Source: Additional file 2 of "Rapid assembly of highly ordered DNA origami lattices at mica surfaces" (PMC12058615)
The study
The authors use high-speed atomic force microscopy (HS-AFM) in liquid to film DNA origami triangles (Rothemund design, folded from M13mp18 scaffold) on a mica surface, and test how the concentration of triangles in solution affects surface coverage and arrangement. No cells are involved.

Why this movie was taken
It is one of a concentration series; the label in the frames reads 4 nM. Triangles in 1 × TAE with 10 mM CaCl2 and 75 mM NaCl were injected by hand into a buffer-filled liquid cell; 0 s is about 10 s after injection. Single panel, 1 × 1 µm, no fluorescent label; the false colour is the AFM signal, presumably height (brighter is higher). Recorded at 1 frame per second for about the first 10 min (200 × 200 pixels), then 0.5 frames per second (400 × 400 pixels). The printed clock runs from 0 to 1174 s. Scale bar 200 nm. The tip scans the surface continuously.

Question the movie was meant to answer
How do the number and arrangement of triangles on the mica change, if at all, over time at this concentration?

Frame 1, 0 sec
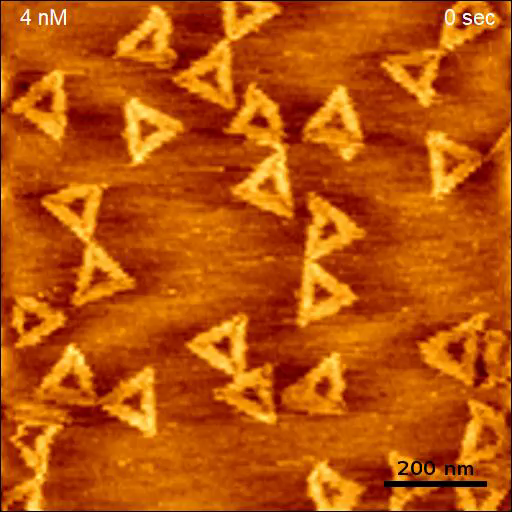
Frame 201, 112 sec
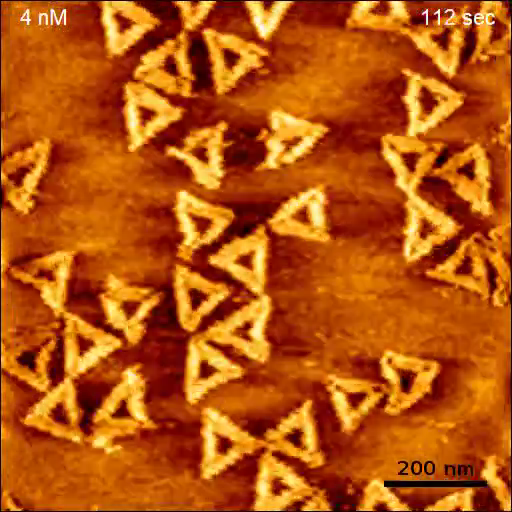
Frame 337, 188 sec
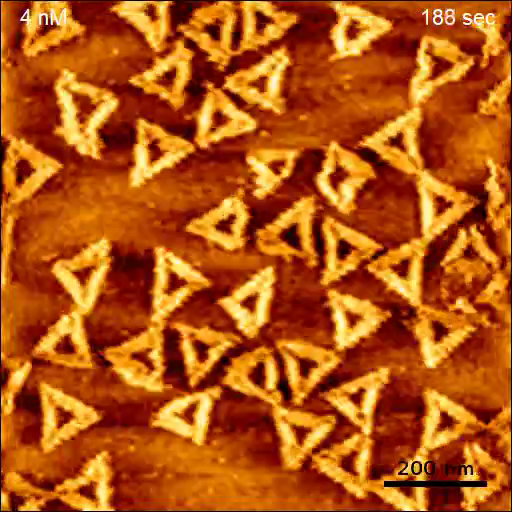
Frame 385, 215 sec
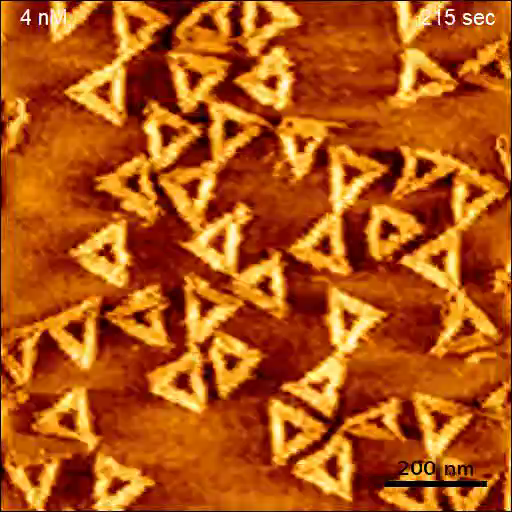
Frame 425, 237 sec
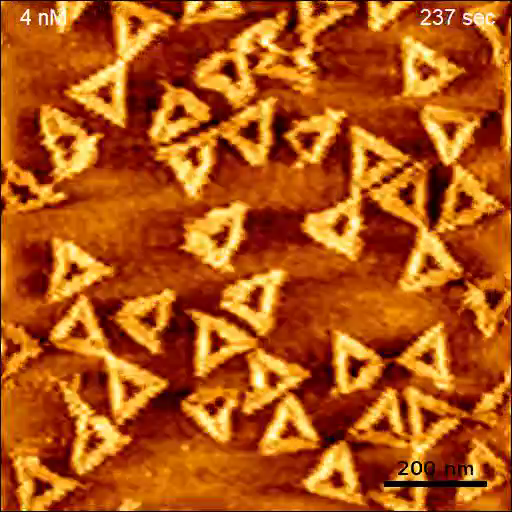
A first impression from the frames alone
Triangles share one edge orientation long before they are crowded, and the later lattice keeps it. Seen: from the first frame, most well-resolved triangles have one edge nearly perpendicular to the fast-scan direction and point one of two opposite ways, even with wide bare mica around them. The dense lattice keeps the same edge axis to the end. My earlier estimate was about 85% within 12° up to 165 s, against 40% expected for random turning. Inference: something orients single triangles before neighbours can. The scanning tip is the leading candidate; the mica crystal axis or flow at injection are others. If it is the tip, the lattice is partly written by the measurement, and collinear corner pairs need no angle-specific bond.

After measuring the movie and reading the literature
Lone DNA triangles already share one edge direction
In all five films, about 70% of DNA origami triangles on nearly bare mica (42 of 60 in the first usable frames) already lie within 12 degrees of one common direction, which the later dense lattice roughly keeps; whether the mica or the scanning tip sets it has not been tested.

The test that would name the cause, turning the scan angle on one piece of mica, is not in these data. What can be checked is the alignment itself, and it is real.

DNA origami triangles floating onto a featureless surface should lie at any angle. In the first usable frame of each of the five films, 42 of 60 triangles have an edge within 12 degrees of perpendicular to the fast-scan direction, against 24 expected by chance. In the 4 nM film the fraction is 71-74% through the sparse phase, and 68-71% for triangles with no neighbour within 150 nm. The first reader's 85% was too high. Rotating the frames rotates the measured axis, and random synthetic triangles with row flattening show no preference. The fraction is lower in parts of the other films (58% in the first 12 nM frames) and when blurred, low-scoring detections are included (52-71%).

The axes in the five films run from -0.5 to +3.3 degrees (frames 46-150). The late lattices lie about 0 to +8 degrees from the scan normal, so the lattice keeps roughly the direction that lone triangles already had, with the 10 nM lattice turned furthest.

Two causes remain close. The tip fits the scan-tied axis in 5 of 5 films, and misaligned triangles jump about three times as often. But no average rotation toward the axis was found in 8,622 tracked steps, though the noise is large. The mica fits the overviews: beyond the filmed square, 3 of 3 magnified panels show the same axis by eye. Fig. S4, made without continuous scanning, looks largely single-oriented in 2 of 2 images, but about 30 degrees from the films. That shows long-range common orientation without repeated scanning, yet it also counts against mica unless mount or scan angle differed. A 90-degree change would give exactly 30 on a six-fold lattice; that is inference. Five axes so near the scan normal also require a consistent mica mount, which the Methods do not mention. I give mica about 40%, the tip 35%, both together or unknown 13%.

The paper measures order only from triangle centres and does not discuss orientation. The nearest paper opened, on scaled-up lattices of the same kind, reports polycrystalline grains of several hundred nanometres, which speaks against strict registry with mica. Epitaxy on mica and tip-driven alignment are each known for other molecules (abstracts only). What is left as new is the shared axis of lone triangles before crowding.

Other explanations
1. Scanning tip orients single triangles, about 35%. For: axis tied to the scan axis in 5 of 5 films; misaligned triangles jump more; without continuous scanning (S4, 2 of 2 images) the axis differs; the paper says scanning may affect order. Against: the same axis in overviews beyond the filmed square; no mean rotation toward the axis in 8,622 pairs, though noise of 16-21 deg makes this weak; the late 10 nM lattice is about 8 deg off. Not excluded: a tip-made seed templating its surroundings, or selective survival of aligned triangles.

2. Mica and tip together, or unknown, about 13%. The two are not exclusive.

3. Flow at injection, about 5%. Injection was manual and varied and triangles keep turning for minutes, which should erase it. Untested.

4. Neighbour contacts only, about 4%. Isolated triangles show the same fraction and a pair has no reason to choose the scan axis.

5. Measurement artefact, about 3%. Rotated-frame and synthetic controls speak against template bias and row flattening. Loss of blurred triangles could inflate the fraction.

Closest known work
Nearest opened: PMC8252642, Scaling Up DNA Origami Lattice Assembly (passages). Same: triangle-based hexagonal lattices on mica. Different: static and dried, polycrystalline with several-hundred-nm grains; the passages read report no axis tied to mica or scan. Left as new: the common axis of lone triangles before crowding.
PMC12058615 (source, opened): same data, no orientation analysis.
PMC9853508, Dynamics of DNA Origami Lattices (passages): review; polycrystalline, electrostatic; no mica-axis or tip alignment in the passages found.
Not opened, abstracts only: PMC11476711 (amyloid fibrils align epitaxially on mica within seconds), PMC5799215 (tip scanning selects one axis for molecules on graphene), PMC7496922 (HS-AFM tip effects on DNA origami substrates).

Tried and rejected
Bias controls (rotation, synthetic) found none. Template detection fails in the closed monolayer (few detections after about 150 s in the 6-12 nM films), so late orientation rests on FFTs with low six-fold contrast and a masked vertical axis. A restoring rotation was looked for in 8,622 pairs and not found; noise leaves this undecided. Paper figures could not be loaded as pixels, so Fig. 3, S1, S3 and S4 angles are by eye. Literature searches on mica or tip alignment found no paper on DNA origami triangles aligning to mica or the scan axis. Not possible here: scan-angle rotation, single-pass imaging of fresh area, mica-lattice imaging.

